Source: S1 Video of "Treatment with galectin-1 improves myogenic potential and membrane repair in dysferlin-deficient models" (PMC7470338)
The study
The authors work on limb-girdle muscular dystrophy 2B, caused by loss of dysferlin, a muscle membrane protein. They treat dysferlin-deficient mouse muscle cells and fibres with recombinant human galectin-1 (rHsGal-1), a carbohydrate-binding protein, and test muscle formation and membrane repair.

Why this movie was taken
It illustrates the membrane injury assay. Cultured A/J-/- (dysferlin-deficient) myotubes, multinucleated cells, are wounded with a 405 nm laser under a confocal microscope with a 63x objective. Red is FM1-43, a dye in the medium that fluoresces when bound to lipids; dye entering the cell after injury is the readout for membrane resealing. Left: NT, not treated. Right: 0.11 µM rHsGal-1; the treatment time is not labelled (the matching figure shows 48 h). White arrowheads presumably mark the injury sites, as in the figure. The methods give one image every 5 s for 150 s after injury, plus images before it; no clock or scale bar is visible in the frames supplied, and some movie frames are repeats.

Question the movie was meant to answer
What happens to dye fluorescence at and around the wound after laser injury, and does it differ between untreated and treated myotubes?

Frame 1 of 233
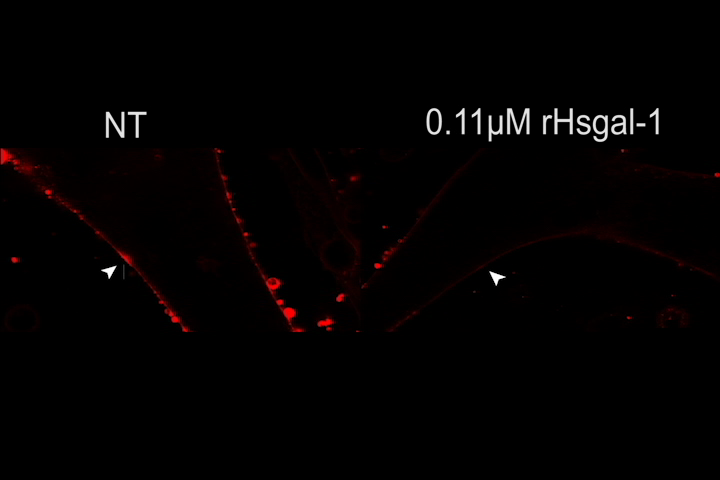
These are multinucleated myotubes whose plasma membrane, the sarcolemma, keeps millimolar external calcium out of the cytoplasm. In healthy muscle, calcium entering through a tear triggers repair: dysferlin, a calcium-sensing membrane protein, helps bring vesicles and membrane to the wound, where annexins and other proteins help close it within seconds to minutes. These A/J-/- cells lack dysferlin, so their resealing should be poor. The laser wound asks whether galectin-1, which binds and cross-links surface sugars, lessens the defect. FM1-43 barely fluoresces in water and cannot readily cross intact membrane, so it should flood internal membranes only while a hole is open.

For now both myotubes largely exclude the dye: FM1-43 traces their edges and the interiors stay dark. The bright beads and rings along the untreated sarcolemma are probably blebs, vesicles or attached membrane debris. The untreated cell already has a small FM1-43 patch just inside the membrane beside the arrowhead, whereas the treated cell's marked edge is thin and even. That patch could be early dye entry, or a membrane fold or endocytosed dye present before wounding; one frame cannot decide. The two cells therefore start from different baselines, and later brightness must be judged as change within each.

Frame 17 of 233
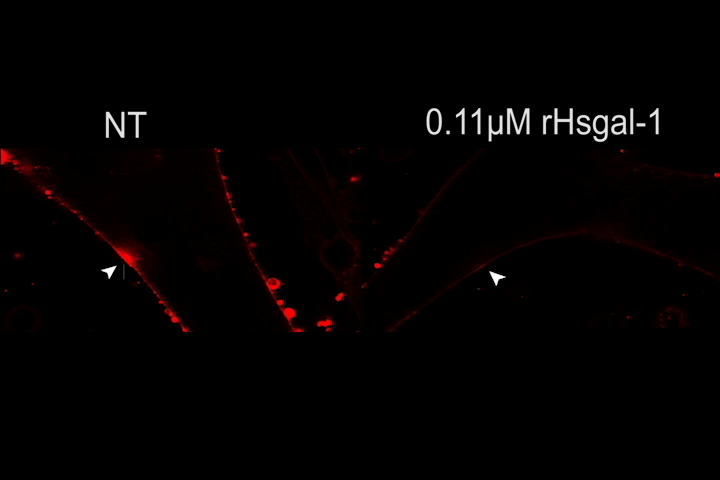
The untreated myotube is taking up dye through its wound, so its sarcolemma has probably not yet resealed. FM1-43 more than doubles beside the arrowhead in two steps, spreading inward as a fan, while the rest of the cell's edge and a neighbouring cell stay about the same, which argues against a general change in focus or staining. Because it grows from the same spot, the small patch seen at the start now looks more like early dye entry than an unrelated fold.

Entering FM1-43 probably binds the first internal membranes it meets, such as sarcoplasmic reticulum and mitochondria, so the signal stays brightest next to the hole and fades deeper in. Vesicles or membrane gathering at the wound could add to it. Calcium should be entering by the same route, but this dye does not report it.

The galectin-1-treated myotube is also admitting dye, but far less. Its sarcolemma brightens by about 70% at the arrowhead and a very faint haze appears just inside, while the rest of its edge stays level, so this wound has been made too. The smaller entry could mean quick resealing or a smaller wound. New images arrive about twice as often for this cell, so the two cells may not share one clock.

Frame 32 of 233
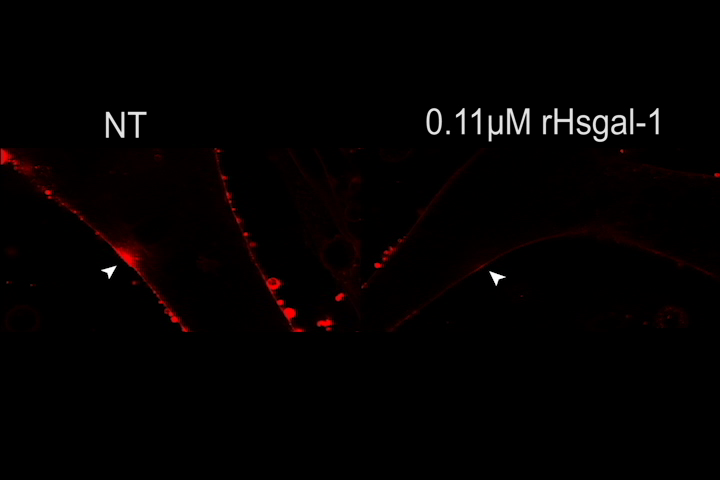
The untreated myotube's FM1-43 signal is still spreading inward from the wound. In one step the fan's dim outer part gains about half its brightness again, reaching a little farther into the cytoplasm and along the inner face of the sarcolemma, then stays steady. Because movie frames are repeats between new images, that steadiness is not evidence of resealing.

The core at the membrane gains about 10%, and only its very centre is saturated, so dye is still accumulating there as well as farther in. Dye is probably filling membranes next to the hole and then reaching deeper ones, its advance slowed by binding to lipid along the way. A leak that remains open would do this, but dye already inside could also redistribute after closure; only a continued rise in total signal would favour the open leak.

The galectin-1-treated myotube continues its own small uptake: the edge at the arrowhead and the faint haze inside it brighten slowly, while the rest of its sarcolemma does not. It is leaking dye inward from a local wound, much more weakly than the untreated cell.

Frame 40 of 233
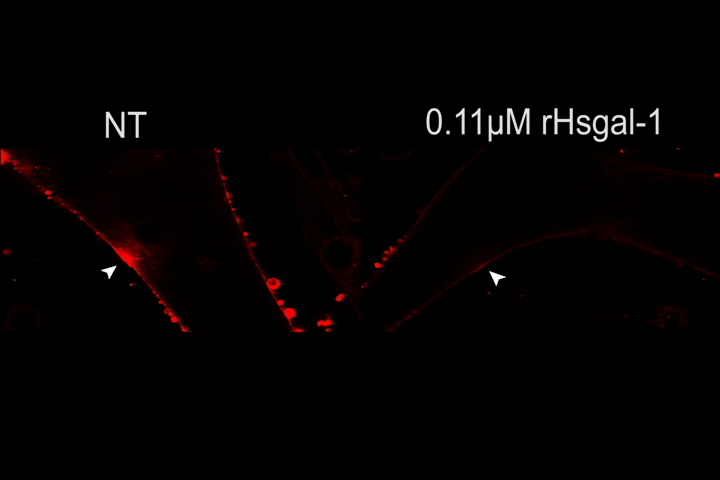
The untreated myotube is still passing FM1-43 deeper into its cytoplasm. The outer fan gains reach and contrast in two steps, brightening by more than half, while the core at the sarcolemma gains about a tenth. Loose particles outside the cell also shift only at those two steps, so this stretch probably holds just two new images, about 10 s at the stated rate.

The dye now shows fine streaks and better outlines a dark oval deeper in the cell, probably a myonucleus. That fits FM1-43 staining membranes around the nucleus, such as sarcoplasmic reticulum, while the membrane-poor nuclear interior stays dark; a vacuole could look similar. The streaks suggest dye spreading among organelles packed between the myofibrils. The total gain is smaller than in the first two steps, which could mean a narrowing hole, or dye being held up by lipid binding; it does not show resealing.

The galectin-1-treated myotube's edge at the arrowhead brightens a little more, and a faint haze now fades inward from it, a weak version of the untreated cell's fan.

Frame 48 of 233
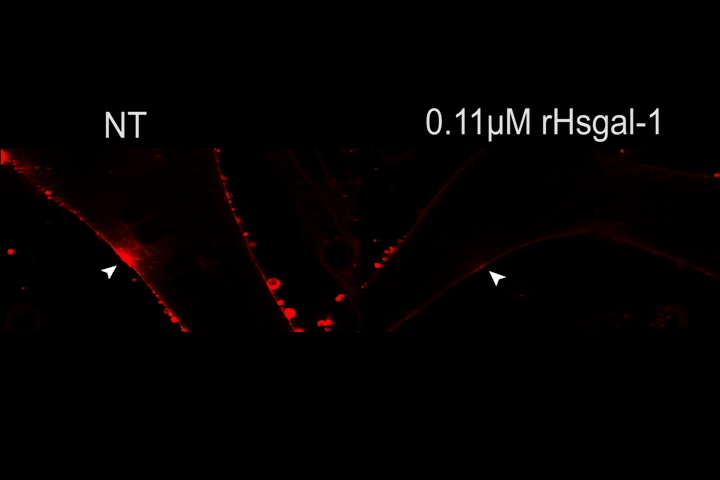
The untreated myotube keeps accumulating FM1-43, more slowly than at first. In one new image the dye gains about 5% in the wound core and more in the faint fan beyond it and along the inner side of the sarcolemma, so both the leak site and deeper membranes are still loading. The dark oval keeps its unstained interior, still consistent with a nucleus surrounded by stained membranes.

The damage remains local. The sarcolemma away from the arrowhead keeps its outline and its beads, with no visible retraction or new blebbing at the wound. Calcium entering through a tear can trigger contraction in muscle, but nothing here shows a contraction large enough to move the cell edge. Either the calcium rise is confined or these cultured myotubes respond weakly; the dye cannot tell which.

The galectin-1-treated myotube's edge at the arrowhead and its faint internal haze also brighten slightly. The contrast between the cells is therefore one of amount, not presence, of dye entry, and its cause, including any difference in wound size or timing, remains unresolved.

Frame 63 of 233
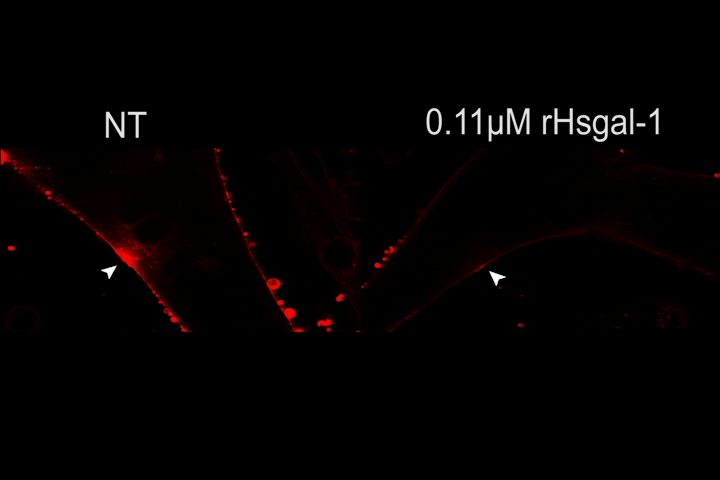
The untreated myotube's internal membranes are still gaining FM1-43, and the dye now maps the cell's interior as well as its wound. The fan strengthens by about 15% around the dark oval, and a stained strip separates it from a second dark area beside it along the cell. Two neighbouring myonuclei with membrane packed between them would look like this, as expected in a multinucleated cell, though vacuoles remain possible without a nuclear stain.

The core at the sarcolemma gains only a few per cent, so most of the visible gain is away from the wound. That pattern fits dye moving from the loaded region to free lipid deeper in. The cell's total signal also rises, however, and moving dye already inside should not add to it much, so a continuing leak probably contributes.

The galectin-1-treated myotube is slowly taking up dye too. Its edge at the arrowhead and the haze just inside brighten by roughly a fifth, while the same sarcolemma farther along stays level, so the signal belongs to the wound and is not general staining.

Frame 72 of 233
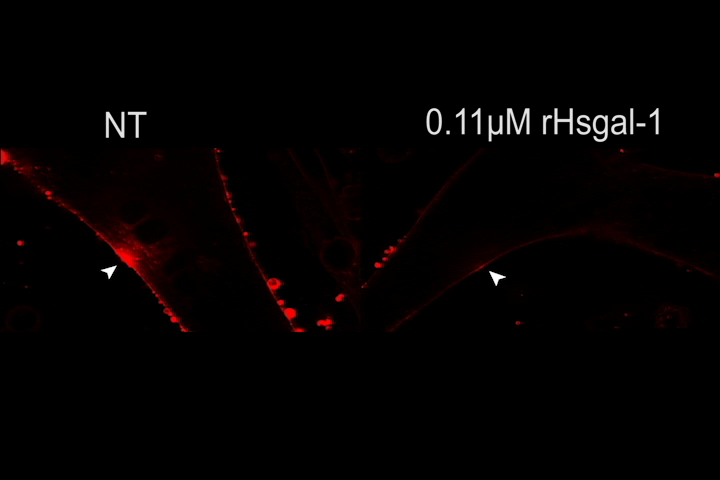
The untreated myotube's internal membranes gain more FM1-43, by about a fifth in the fan beyond the wound, so the two dark, probably nuclear, areas stand out and a further pair becomes faintly outlined on the other side of the fan. The drifting particles outside the cell suggest only two new images here, about 10 s at the stated rate, so uptake is clearly slower than in the first burst but has not stopped.

FM1-43 carries two positive charges and does not readily cross a lipid bilayer, so dye that has entered is largely trapped on cytoplasmic membrane faces. The signal therefore roughly accumulates past entry: resealing should appear as a plateau, not a fall. The core, the fan and the whole cell are all still rising, so there is no plateau yet, although redistribution of trapped dye could add to the gain away from the wound.

The beads along the untreated sarcolemma stay put while the free particles drift, supporting attachment to the cell. The galectin-1-treated myotube's edge and internal haze gain only a trace.

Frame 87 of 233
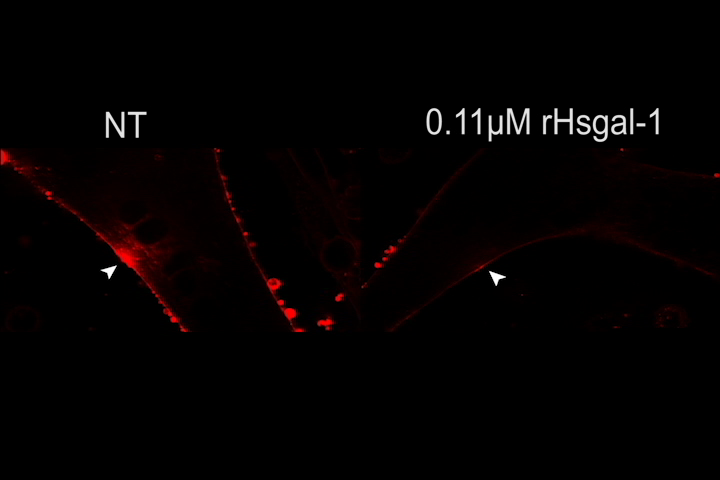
The untreated myotube still shows no plateau. FM1-43 keeps building in the membranes beyond the wound, by a little over a tenth in two steps, and the core at the sarcolemma gains a few per cent. The stained cytoplasm outlines the dark ovals more clearly, including a pair farther along the cell. Several similar, smooth-edged, unstained bodies fit myonuclei in a multinucleated cell better than scattered vacuoles, though no nuclear marker confirms it.

A free particle outside the cell fades from view late in this interval, but the sarcolemma and its attached beads stay sharp. The particle therefore probably drifted out of the focal plane, and a focus shift is unlikely to explain the internal gain. In other work, wild-type mouse fibres rapidly stopped taking up FM1-43 after laser wounding, whereas dysferlin-deficient fibres did not (PMC3362551). This continuing rise resembles that defect, but redistribution of trapped dye may contribute.

The galectin-1-treated myotube's marked edge brightens by about a sixth and its haze by a tenth, so its small uptake is continuing too.

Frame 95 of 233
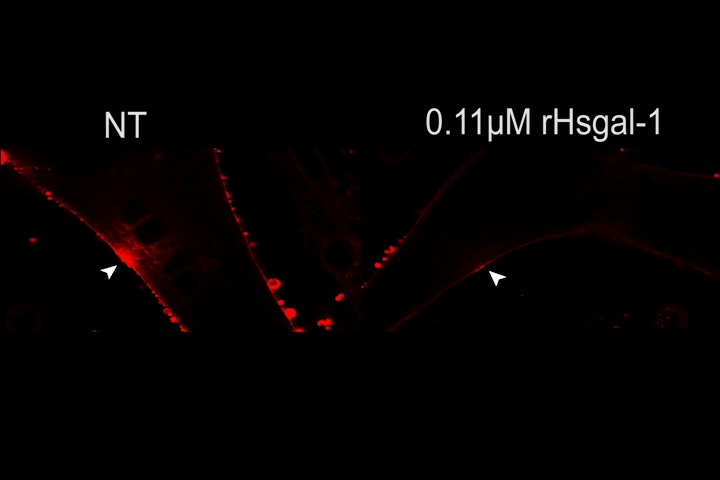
The untreated myotube gains a little more FM1-43 in the one new image here: about 5% in the fan and slightly more around the ovals farther from the wound. A neighbouring unmarked cell stays level, so the gain is not a change in staining or illumination. Dye entry and spread are slow but have not stopped.

The staining still falls steeply from the wound into the cytoplasm. FM1-43 binds membranes reversibly, so if the hole had closed, trapped dye should gradually even out, dimming the core as deeper membranes brighten. The core instead gains a trace, and only its centre is saturated, so a hidden decline is unlikely. That favours a continuing leak, although membrane gathering at the wound could also hold dye there.

A particle appears outside the cell in the newest image while the sarcolemma stays sharp, consistent with loose debris drifting through the focal plane. The galectin-1-treated myotube's edge and haze each gain several per cent, so it too is still accumulating dye.

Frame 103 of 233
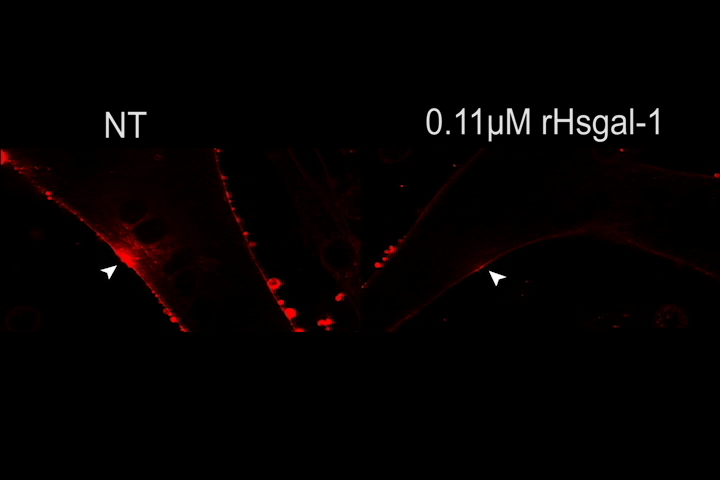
The untreated myotube's interior gains slightly more FM1-43 in its one new image, while the wound core holds level. The fan and the cytoplasm around the probable nuclei brighten by roughly 5 to 8%, a change hard to see by eye but in the same direction as every earlier step. Spread now outweighs build-up at the sarcolemma.

A level core beside a rising interior could mean that dye leaves the core for deeper membranes about as fast as new dye enters. It could also mean that the core's membranes are nearly filled while a leak feeds those beyond, or that trapped dye is moving after closure. The cell's total signal is still rising, which fits some continuing entry. A free particle beside the cell disappears in the newest image while the cell edge stays sharp, as expected for loose debris.

The galectin-1-treated myotube's marked edge and inner haze gain a few per cent. It keeps loading slowly, without the strong core or nuclear outlines seen in the untreated cell.

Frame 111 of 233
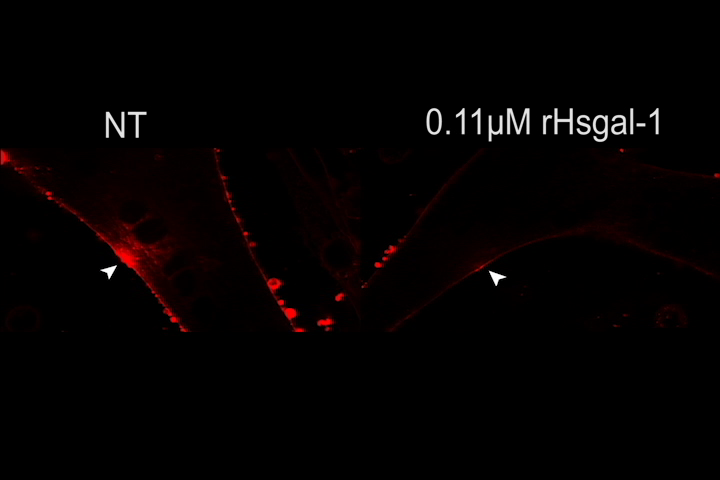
The untreated myotube continues its slow gain. Its internal membranes brighten by about 4% in the fan and by a similar amount along the inner face of the sarcolemma, and the core by about 2%, so no plateau has been reached. A slow leak, redistribution of trapped dye, or both remain possible.

The stained cytoplasm next to the wound is grainy, with small bright points and short streaks that largely keep their places. Dye held on fixed organelles, such as mitochondria or sarcoplasmic reticulum, would look like this. Vesicles moving toward the hole should shift between images, and no such traffic is visible, though it could be too small or too fast for this sampling. The ovals also keep their shape and position, so the cell is not visibly contracting around the injury.

The galectin-1-treated myotube's haze gains a trace and now contains a small, distinct stained body just inside the sarcolemma beside the arrowhead. It could be an organelle picking up entered dye or membrane internalized near the wound, one of several ways cells remove damage; the dye cannot tell which.

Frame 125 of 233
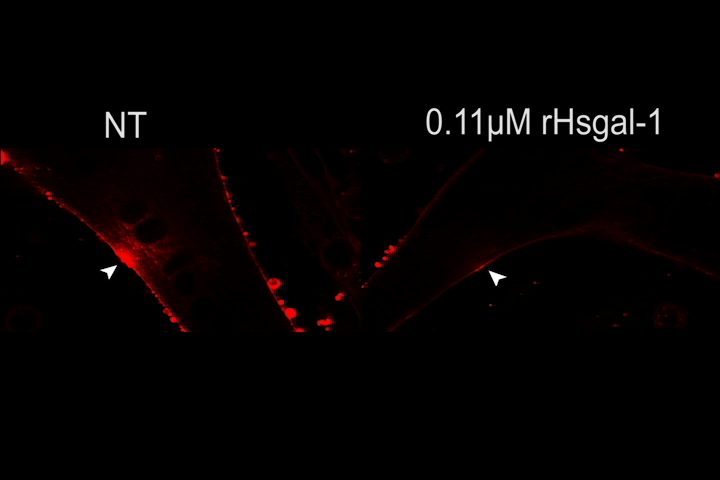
The galectin-1-treated myotube is still gaining a small amount of FM1-43 at its wound. The marked stretch of sarcolemma and the haze fading inward from it brighten by about a tenth over several new images, while the edge farther along stays nearly level and the opposite edge has no comparable halo. Because the haze grows in place, dye entry explains it better than out-of-focus light from a sloping membrane. Its entry is limited but not finished, so this movie does not yet show early resealing; a small wound that stays slightly open would look the same.

The untreated myotube also gains a little, about 2% in the fan and more along the inner face of the sarcolemma, with its strongly stained membranes still grading into dimmer cytoplasm around the probable nuclei. The cells differ mainly in how much dye they accumulated earlier, and the untreated cell is still adding more in absolute terms. Loose particles come and go outside the treated cell, so new images were recorded and its gain is not an effect of repeated frames.

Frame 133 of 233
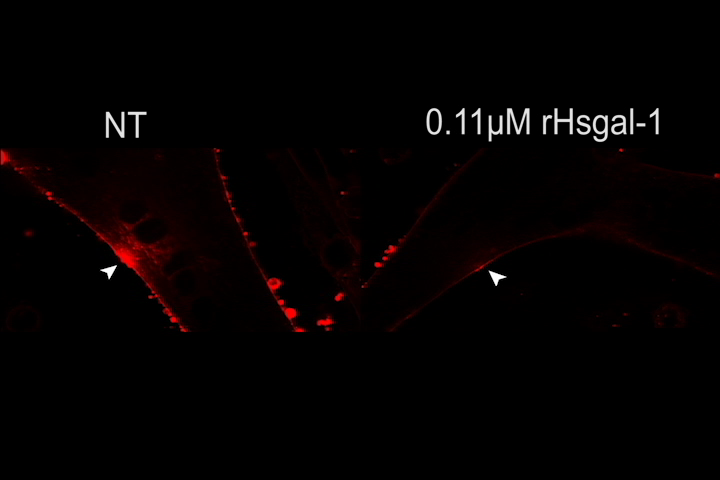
The untreated myotube gains a few per cent more FM1-43 around its probable nuclei, and relatively most in the cytoplasm farthest from the wound, while the core at the sarcolemma gains only about 1%. Each single step is now near the limit of what the eye can see, but the direction has not changed since the first burst, so this is slow continued loading and not a plateau. Trapped dye moving outward would favour the distant cytoplasm in this way, and a small leak could keep the core supplied meanwhile.

A small bead appears against the outside of the untreated sarcolemma, some distance from the arrowhead, and stays. It arrives in one step, along with another particle in the medium, so it is probably debris that settled there; a new bleb is possible but was not seen growing from the membrane.

The galectin-1-treated myotube keeps its bright edge level and its haze gains a trace while loose particles outside it vanish. So short a stretch cannot show that its dye entry has ended.

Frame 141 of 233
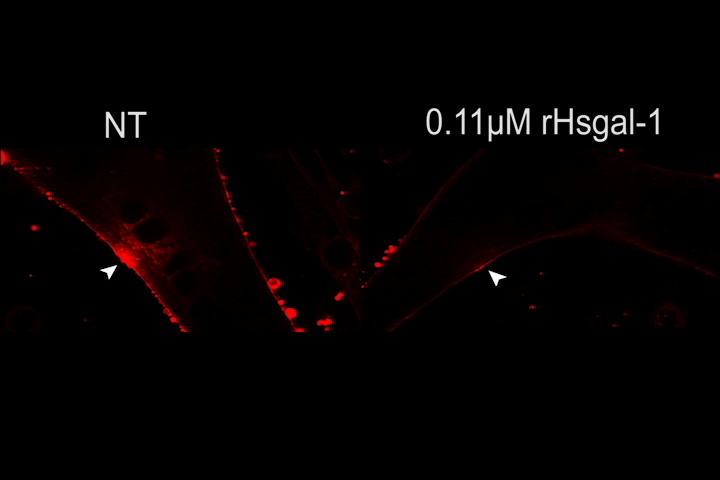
The untreated myotube's slow loading continues at about 1 to 2% in the wound core and the grainy membranes beside it, and a little more in the far cytoplasm. Only one new image was added for this cell, so the stretch says little alone, but it extends the same upward drift. It cannot separate a slow leak from redistribution of dye already inside.

The small bead that I said had arrived and stayed on the untreated sarcolemma leaves in one step, with no scar or dye entry where it sat. It was therefore probably loose debris touching or passing the cell, not a bleb, whereas the long-standing beads next to it remain in place.

The galectin-1-treated myotube's edge is nearly level and its haze gains a trace while new particles appear outside it. Its total internal signal also edges up, so its limited dye entry is slow, not clearly ended.

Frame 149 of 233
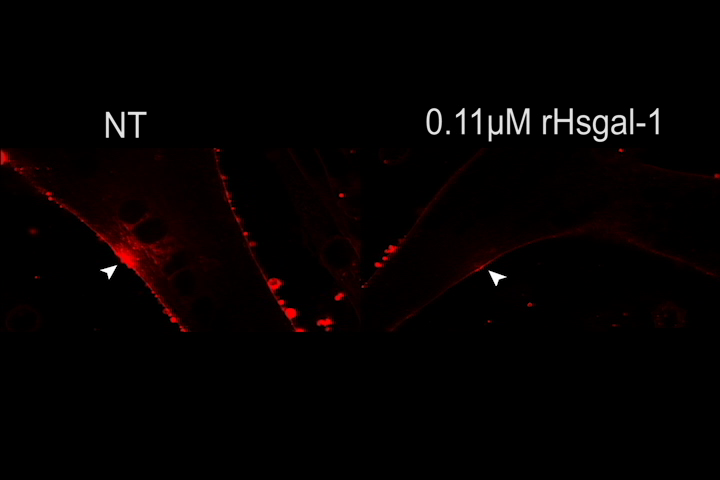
The untreated myotube gains a little more FM1-43 in its interior, about 4% in the streaked membranes of the fan and proportionally more in the far cytoplasm, while the wound core is almost level. A loose particle outside this cell dims and shifts in a single step, then stays put, so only one new image was added. Dye keeps reaching membranes away from the hole, by leakage, redistribution, or both.

The untreated cell's injury also stays local. Its sarcolemma away from the arrowhead keeps its attached beads, and the cell does not visibly swell or retract here, or stain strongly throughout, as a cell losing its barrier altogether probably would. That argues against progressive rupture, but not against a small persistent hole.

The galectin-1-treated myotube's bright edge gains about 4% and its haze a trace while debris moves outside it. Its entry therefore remains small and slow, without a demonstrated end.

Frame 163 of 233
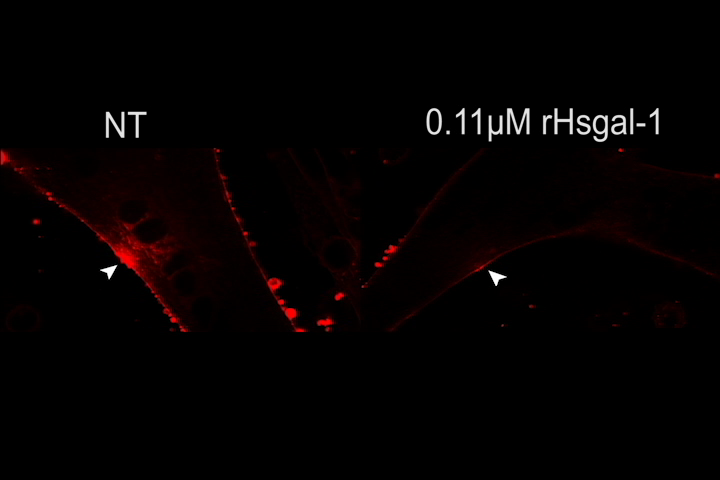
Both myotubes are still gaining FM1-43. Particles in the medium move in two steps, so the untreated cell has two new images, about 10 s, in which its fan brightens by about 4%, its core by about 2%, and its far cytoplasm by about 16% from a low level. The probable nuclei are correspondingly better outlined, while a neighbouring unmarked cell stays level.

The untreated cell took up much dye early and has slowed, but it has not levelled off, so the comparison with dysferlin-deficient fibres that fail to halt dye entry still stands. Late closure with trapped dye moving outward could explain the distant gain. The core would then be expected to fade, and it has not, so a small leak feeding it remains likely. The steep, lasting gradient suggests dye held on fixed membranes near the wound, possibly including damaged membrane gathered there.

The galectin-1-treated myotube's edge gains about 4% and its haze about 9%. The difference between the cells rests mainly on earlier uptake, but neither has clearly sealed.

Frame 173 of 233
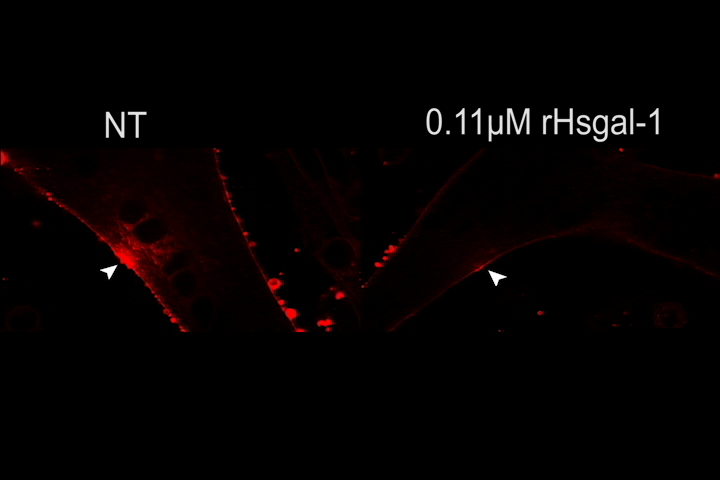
The untreated myotube's dye front keeps moving into cytoplasm far from the wound, which brightens by nearly a fifth from a low level over two new images, about 10 s. The fan gains about 3% and the core about 1%. Gain is thus shifting from the wound toward distant membranes, as expected when dye spreads along or between organelles from a loaded region, with or without a small leak still feeding it.

The untreated cell's sarcolemma is slightly knobbly at the wound core, and these bumps do not visibly grow or detach here. They could be damaged membrane, or vesicles held there, that keep binding dye; that would help explain why the core stays bright. Active shedding of membrane, one way cells remove damage, is not visible at this resolution.

The galectin-1-treated myotube's bright edge is almost level and its haze gains about 4%, so its dye entry remains limited but is still accumulating.

